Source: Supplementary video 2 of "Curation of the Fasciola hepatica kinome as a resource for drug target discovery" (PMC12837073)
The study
The authors catalogue the protein kinases of the parasitic liver fluke Fasciola hepatica, then expose immature and adult flukes in culture to four small-molecule kinase inhibitors, the reference drug triclabendazole or the solvent DMSO for three days, and score worm motility every 24 h.

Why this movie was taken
It is one of eight reference clips (four of adults, four of immature flukes) illustrating the motility scale: 0 = no movement even after stimulation with forceps, 1 = minimal, 2 = reduced, 3 = normal movement. This clip shows an adult. Adults were collected from bile ducts of infected rats 12-15 weeks after infection and kept in RPMI-1640 with 5% chicken serum at 37 °C. Worms were viewed with a stereo microscope at 10x magnification; no fluorescent marker is described. It is a single view. The treatment of this worm, the time in culture, the frame interval and the scale are not stated, nor whether it was touched with forceps.

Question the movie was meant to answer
How much does this adult fluke move, which parts of its body move, and which score on the 0-3 scale fits?

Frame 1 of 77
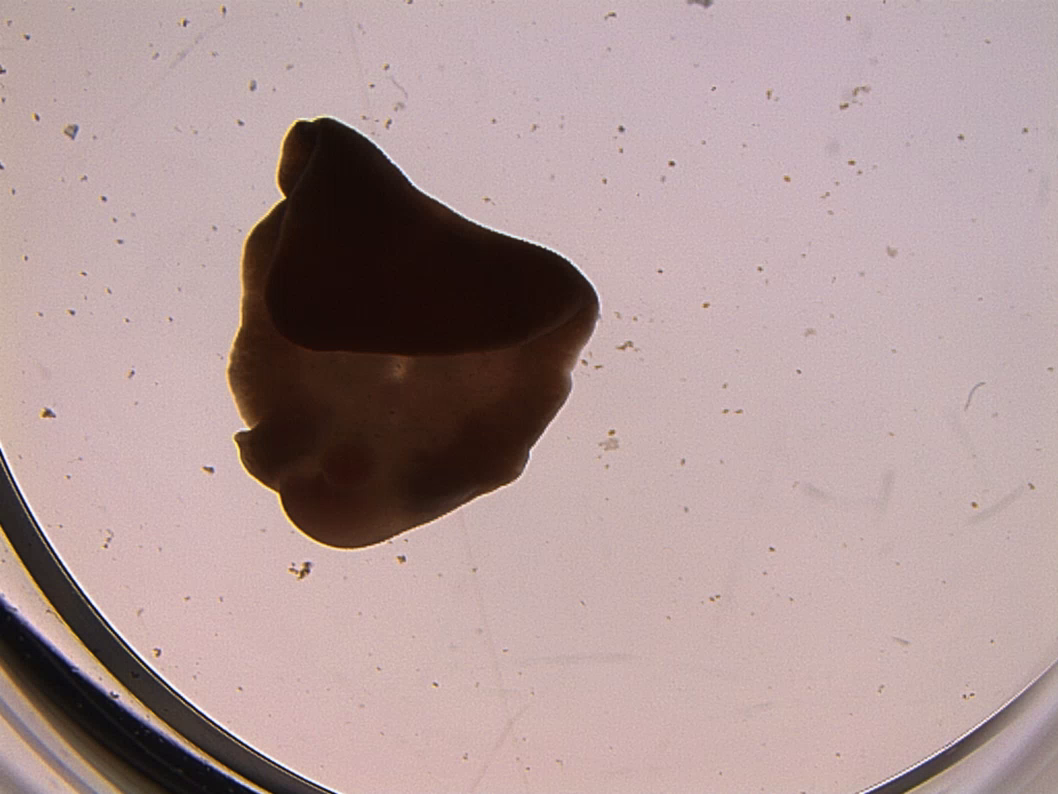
The animal is an adult liver fluke, a flat, leaf-shaped worm without a rigid skeleton. A living syncytial tegument covers it, and beneath that lie circular, longitudinal and diagonal muscle layers, with dorsoventral fibres crossing the soft parenchyma. From other work, paired cerebral ganglia and nerve cords drive these muscles, with serotonin the main excitatory transmitter of flatworms and acetylcholine inhibiting Fasciola muscle (PMC6114109). Muscles pulling against the deformable body let the fluke extend, shorten, curl and ripple its margins, while the oral and ventral suckers grip the bile duct. Motility therefore reports on nerve, muscle, energy supply and tegument together; a kinase inhibitor could reduce it through any of these.

Here the fluke lies folded on itself rather than spread as a leaf. Overlapping body layers block most of the transmitted light, leaving the folded half almost opaque, while the thinner part lets some through. The sharply bounded round patch in the thinner part is most likely the ventral sucker, the largest muscular disc of the worm. The rounded lobe beside it would then be the head end (cephalic cone), and the folded half the hind body. The margin is scalloped, with small lobes that could be local contractions or passive creases. The outline looks continuous, without obvious gross rupture. A fold can be held by muscle or simply persist in a limp worm, so one frame cannot give a motility score.

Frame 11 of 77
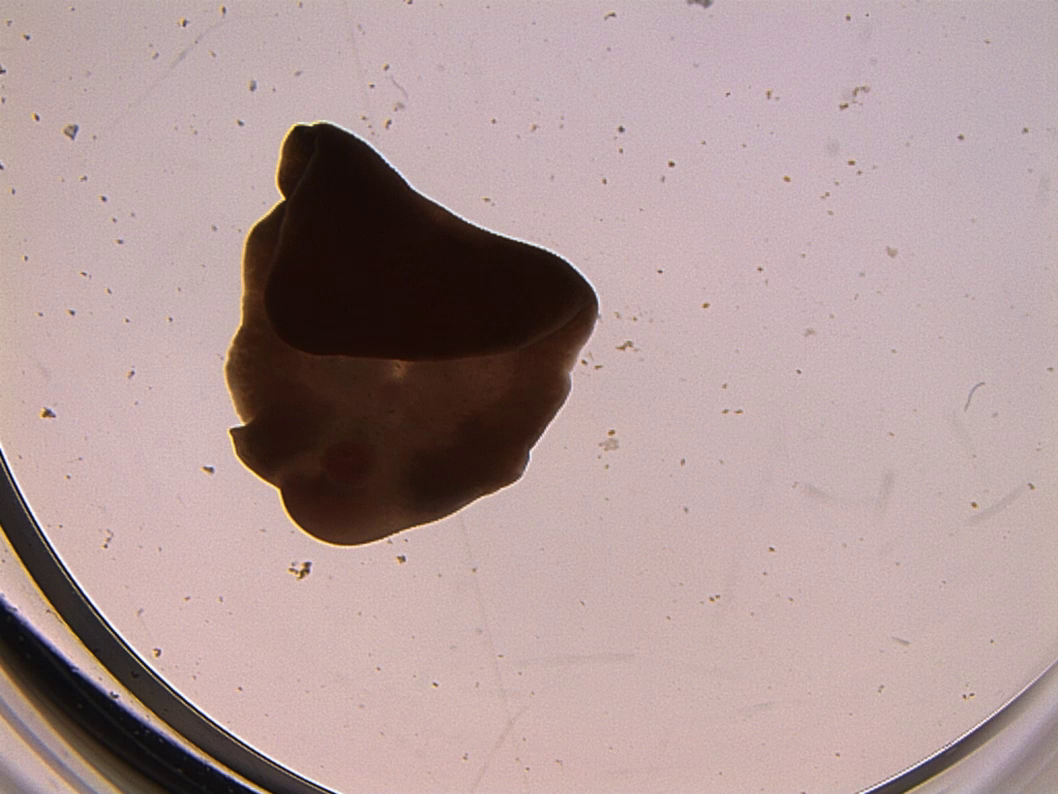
The fluke is deforming slightly and slowly, most likely through weak contraction of its body-wall muscle, but it neither unfolds nor travels. The folded end and the opposite rounded margin have drawn a little toward each other, shortening the body by only about 2%. The edge of the folded layer has crept farther over the thinner part, and the small pointed lobe on the scalloped side has pushed slightly outward. The particles around the worm stay put, so this is not a stage shift, and body parts moving in different directions argue against simple drift.

Longitudinal fibres shortening against the incompressible parenchyma would probably produce this kind of change, with tissue displaced sideways. Passive settling of the fold could account for part of it. The round dark patch moves with the surrounding tissue and shows no independent pumping. No forceps are visible. So far, activity looks well below vigorous motility, but this short interval cannot separate minimal from reduced movement.

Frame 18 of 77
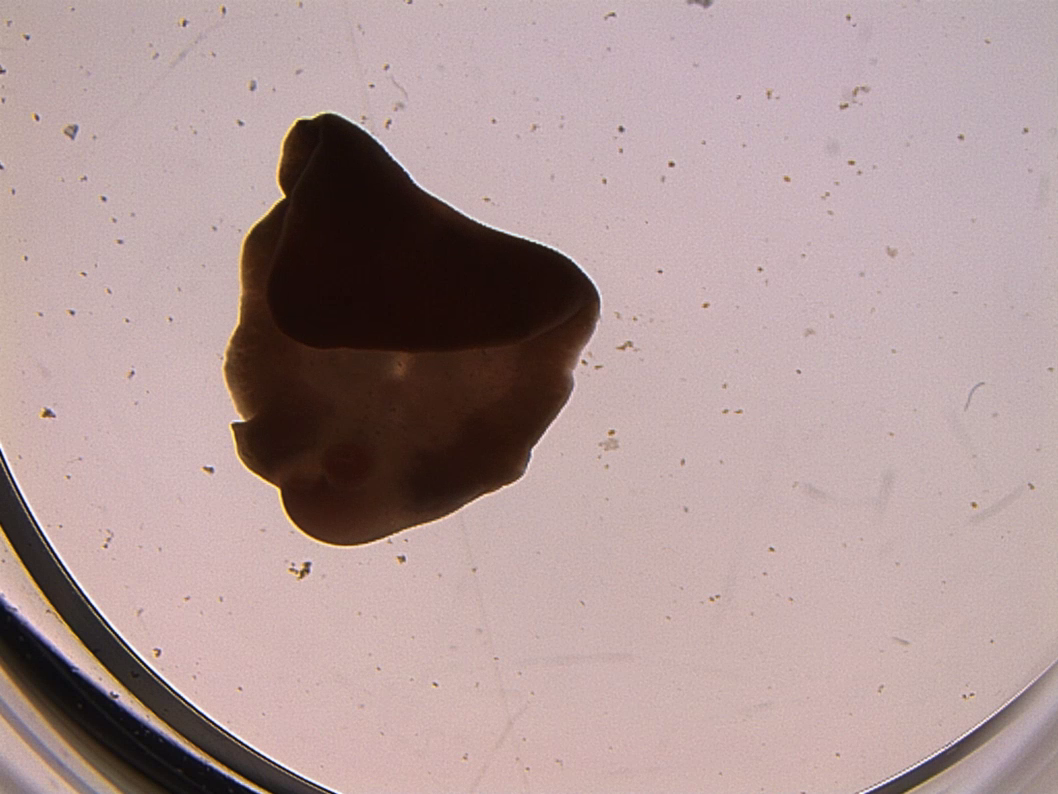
The fluke has reversed its earlier shortening: the folded end now pushes outward and the body lengthens by roughly 2–3%. It stays almost still for the first half of the interval, then moves over the last few frames. The narrow tip of the folded end extends while the free edge of the folded layer draws back the same way, uncovering a thin strip of the layer beneath. The opposite rounded margin and the round dark patch barely move.

A pause followed by reversal fits poorly with the passive settling I allowed for, and favours living muscle. Longitudinal fibres in the folded part have probably relaxed, or circular and diagonal fibres there have squeezed the parenchyma toward the tip. The body does not narrow overall, so a whole-body circular contraction is unlikely; a slight shift or tilt of the fold could contribute. With no forceps in view, this looks like weak, local, intermittent movement, which argues against score 0 but also falls short of normal motility so far.

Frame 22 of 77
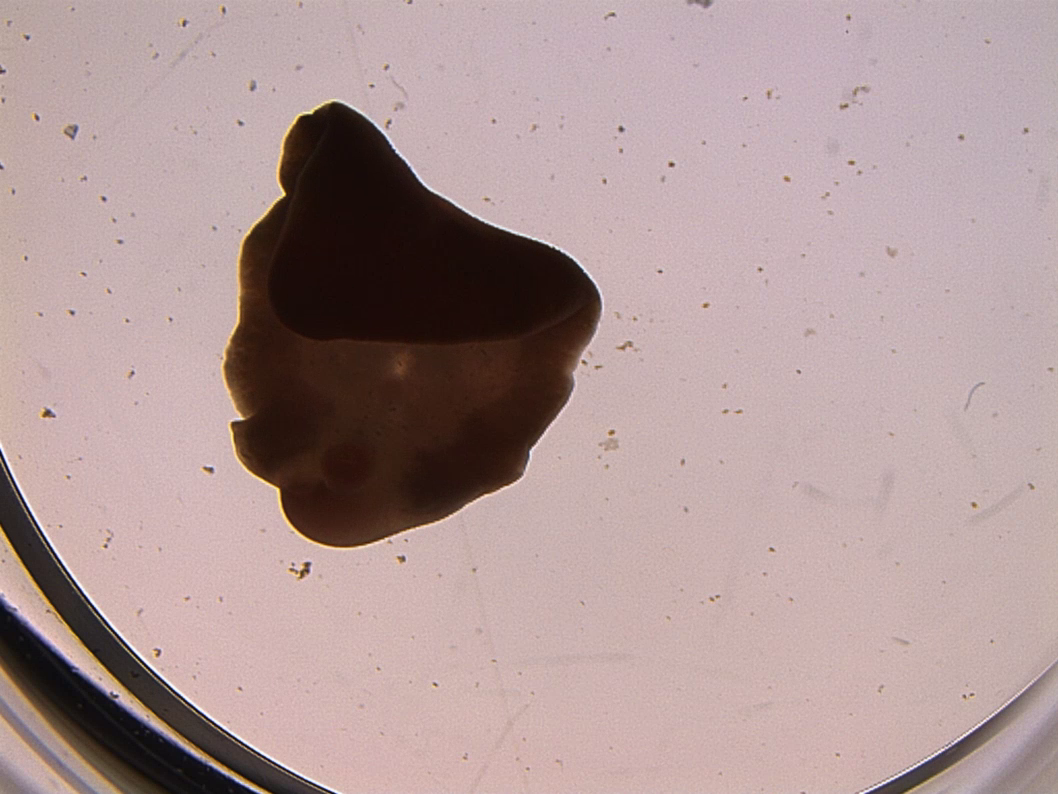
The fluke keeps extending its folded end, so the lengthening that began in the last interval is a sustained stroke rather than a twitch. The narrow tip advances by roughly another 2–3% of the visible body length, in small successive steps without a pause or reversal. The free edge of the overlying layer retreats by nearly 2% in the same direction, exposing more of the layer beneath. The flank beside the tip becomes slightly more concave, while the far rounded margin, its lobes and the round dark patch stay almost put.

Because tip and free edge move nearly together, the overlying flap keeps its length and is carried outward as a unit. The stretch therefore probably lies in the layer beneath it: the span from the pale midline spot of the thinner part to the tip grows by about 4%. A bowed fold flattening out could add to this. The sharper concavity hints at local circular or diagonal muscle squeezing parenchyma toward the tip, though elastic recoil after longitudinal muscle relaxes could contribute. Activity remains slow and confined to one region, without locomotion or unfolding, so minimal or reduced motility still fits better than normal.

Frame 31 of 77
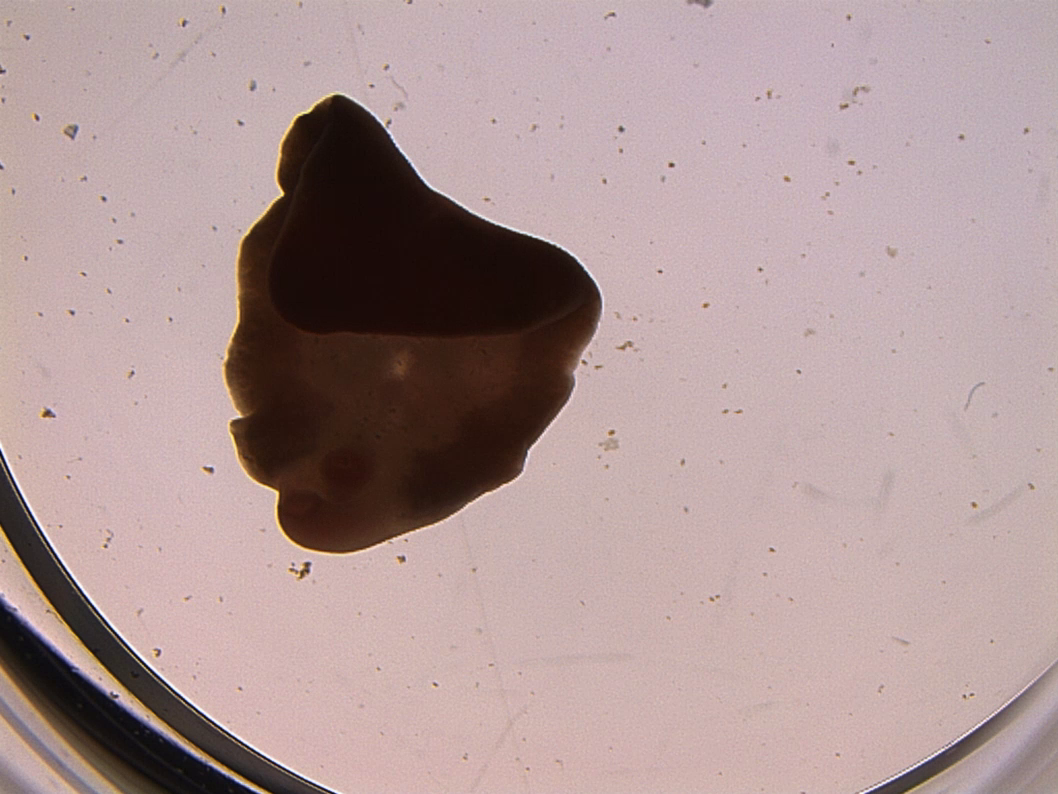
The fluke now extends at both ends, so the half that had been quiet joins in. The folded tip and the free edge of the overlying layer continue their slow slide by a little over 1% of visible body length. The opposite rounded lobe pushes out by about as much, mostly as a gradual change, and the round dark patch travels with it by nearly the same distance.

Within that lobe a second, smaller rounded body emerges beside the notch, with a dark rim around a paler centre, while the larger patch carries a fine slit at its middle. These are almost certainly the oral and ventral suckers, the ventral one being the larger in F. hepatica (PMC5395527), which makes this lobe the cephalic cone. The oral sucker moves away from the ventral sucker, so the gap between them grows by a little over a tenth. The cone is therefore being pushed forward and turned outward from under itself. Probably local circular or diagonal muscle is squeezing parenchyma forward as longitudinal fibres relax. Movement of the head as well as the hind end favours reduced motility (score 2), though such small strokes without locomotion still permit score 1.

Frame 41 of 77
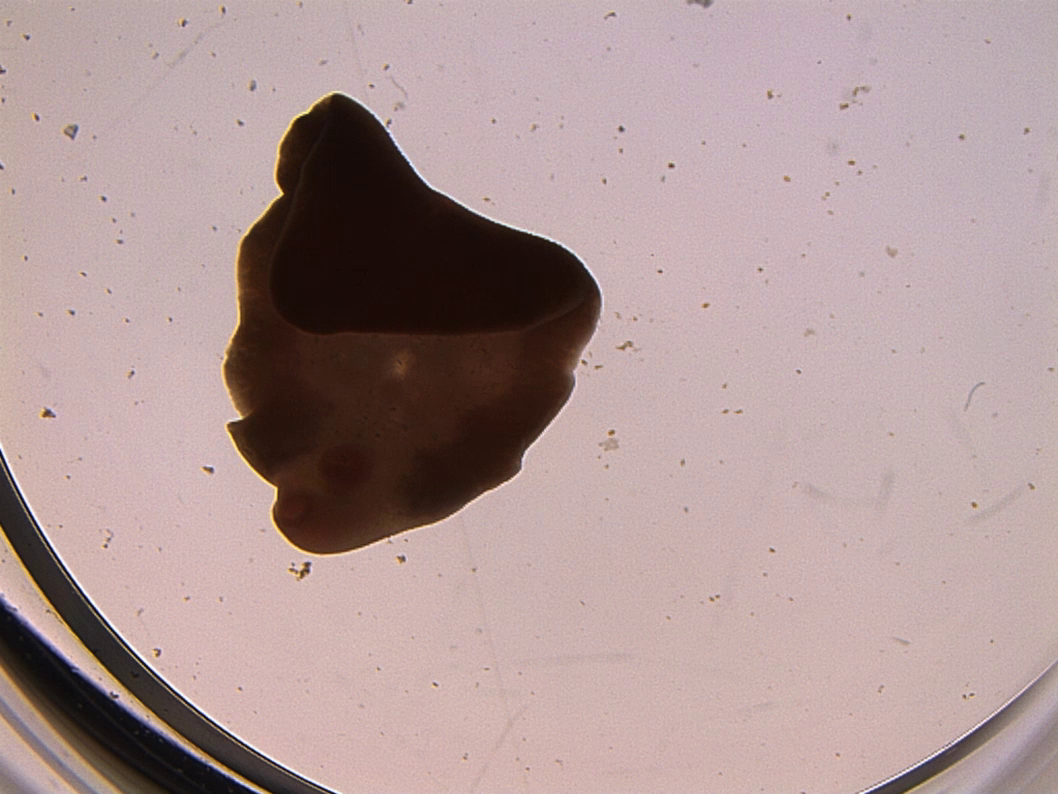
The fluke's activity has now shifted to the head: the cephalic cone leans and extends toward its notched side while the folded end nearly stops. The cone's leading edge advances gradually by about 1.5% of visible body length, and its opposite flank flattens and draws in slightly. The small pointed lobe across the notch also sharpens, but the folded tip and overlying edge barely move.

The oral sucker, still a dark rim around a paler centre, travels with the leading edge to the margin of the cone, while the larger, slit-centred ventral sucker stays almost in place. The gap between them widens by about another 14%. The part of the body in front of the ventral sucker is thus bending and lengthening on its own, though neither sucker visibly grips anything. Uneven shortening of longitudinal or diagonal fibres probably bends the cone, with circular muscle helping to lengthen it. This resembles weak probing, without locomotion or unfolding. Slow movement alternating between regions keeps score 2 favoured, with score 1 still possible.

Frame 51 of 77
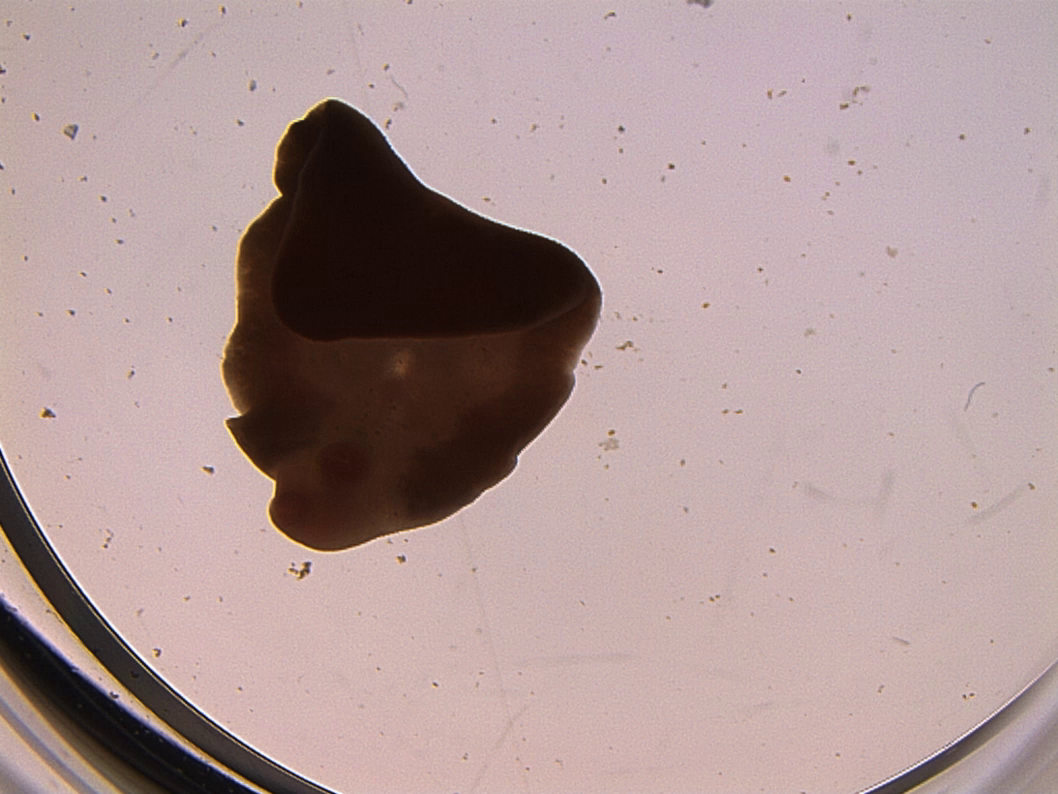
The fluke's hind end has switched from extending to shortening. The folded tip draws in gradually by a little over 1% of visible body length. The free edge of the overlying layer creeps back over the thinner part by about as much on the notched side but hardly at all on the other, so the flap swings rather than simply retracing its outward path. At the head, the end of the cephalic cone retracts by less than 1%, and the ventral sucker shifts toward the fold with the surrounding tissue.

Longitudinal fibres have probably regained tension as the circular and diagonal squeeze eased, more strongly along the notched flank. The head does not undo its earlier probing, however: the cone still leans toward its notched side, and the gap between oral and ventral suckers does not shrink. The cone is being drawn in as a whole while staying bent. The oral sucker has become fainter, perhaps through tilting or thickening of tissue, but still lies at the cone's edge. This second slow shortening suggests a weak, irregular extend-and-retract rhythm, further evidence of live neuromuscular activity. The fluke neither unfolds nor travels; the score remains between 1 and 2.

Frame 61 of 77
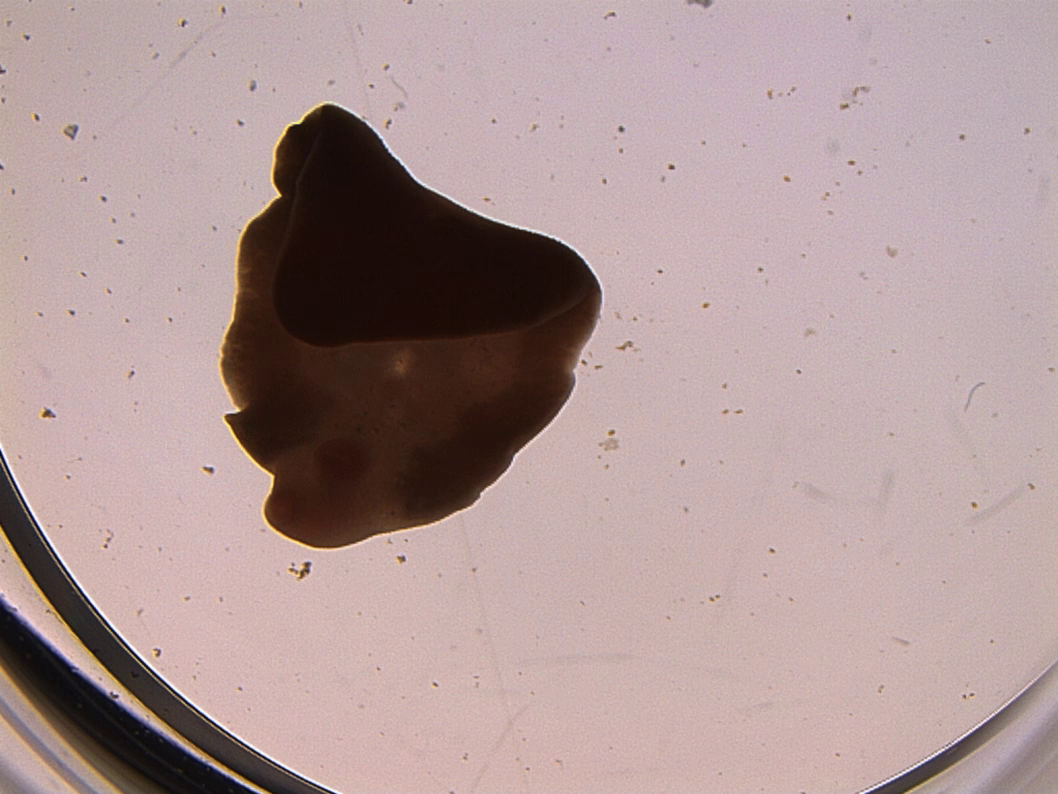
The fluke continues its slow shortening, with no reversal yet. The folded tip draws in by about 1% of visible body length, and the overlying edge creeps about as far across the thinner half on the notched side only, so the flap keeps swinging that way. The cephalic cone withdraws slightly at its end while swinging farther toward its notched side, and the small pointed lobe beside the notch shifts toward the fold. The ventral sucker moves slightly toward the fold with the cone, while the oral sucker swings outward and the gap between the two widens a little more.

Longitudinal fibres are probably still shortening, more strongly on the notched flank so that the cone bends as it retracts. On the opposite flank, one small marginal bump flattens while a slight step appears nearer the cone. This could be a weak marginal ripple driven by local muscle, or passive creasing as the body shortens.

The fluke therefore sustains coordinated but feeble contraction, without unfolding, travel or visible sucker attachment. That rules against score 0 and, with both ends and a margin involved, keeps score 2 ahead of 1.

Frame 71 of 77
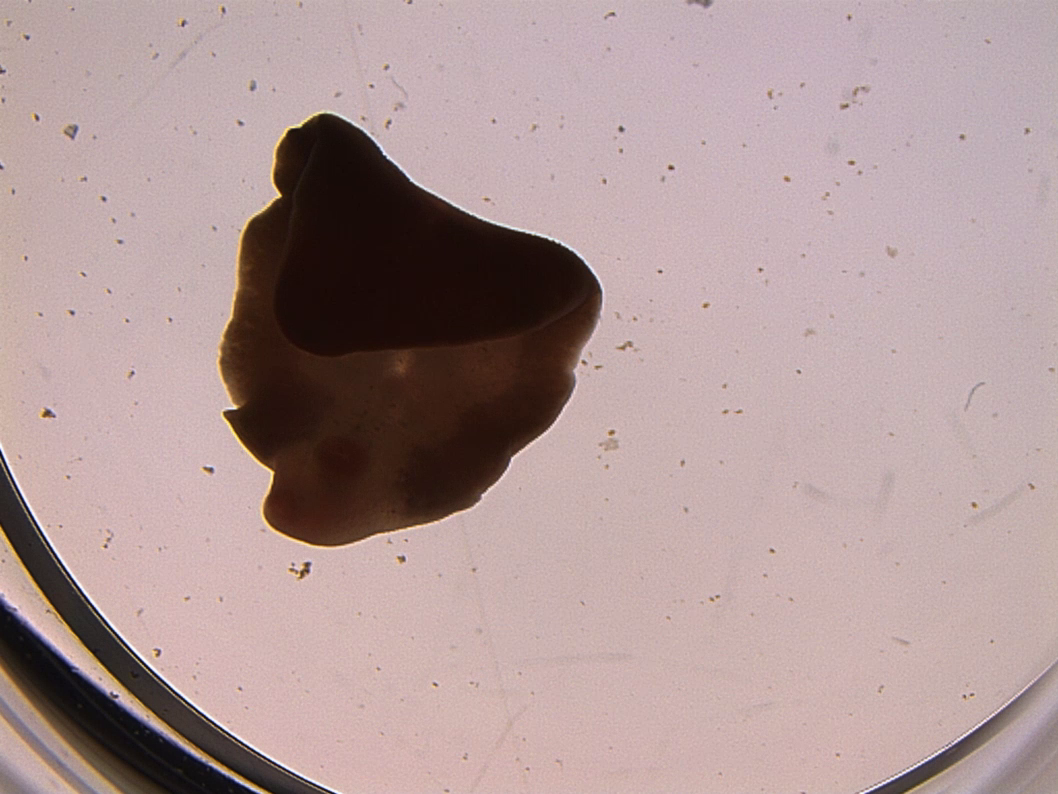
The fluke continues its slow retraction, but now mostly at the folded end. The tip draws in by about 2% of visible body length, roughly twice as much as in the previous interval. The free edge of the overlying layer advances as far over the thinner half on the notched side and about half as far on the other, in small, steady steps. The notch in the margin just below the tip and the rounded side of the fold hardly move, nor does the ventral sucker, while the cephalic cone withdraws only marginally.

The overlying flap keeps its length, so it is being carried inward as a unit. The span from the tip to the pale midline spot of the thinner part shortens by about 3%, so the contraction probably lies in the layer beneath the flap. Longitudinal or diagonal fibres there probably pull it in; elastic recoil or the fold's weight could help, although its earlier outward stroke favours muscle. On the flank opposite the small pointed lobe, the margin's step deepens slightly, which may be creasing. This remains feeble, regional movement. Score 0 is excluded, and because the head was the active part earlier, its quiet here looks like alternation between regions and does not by itself lower the score below 2.

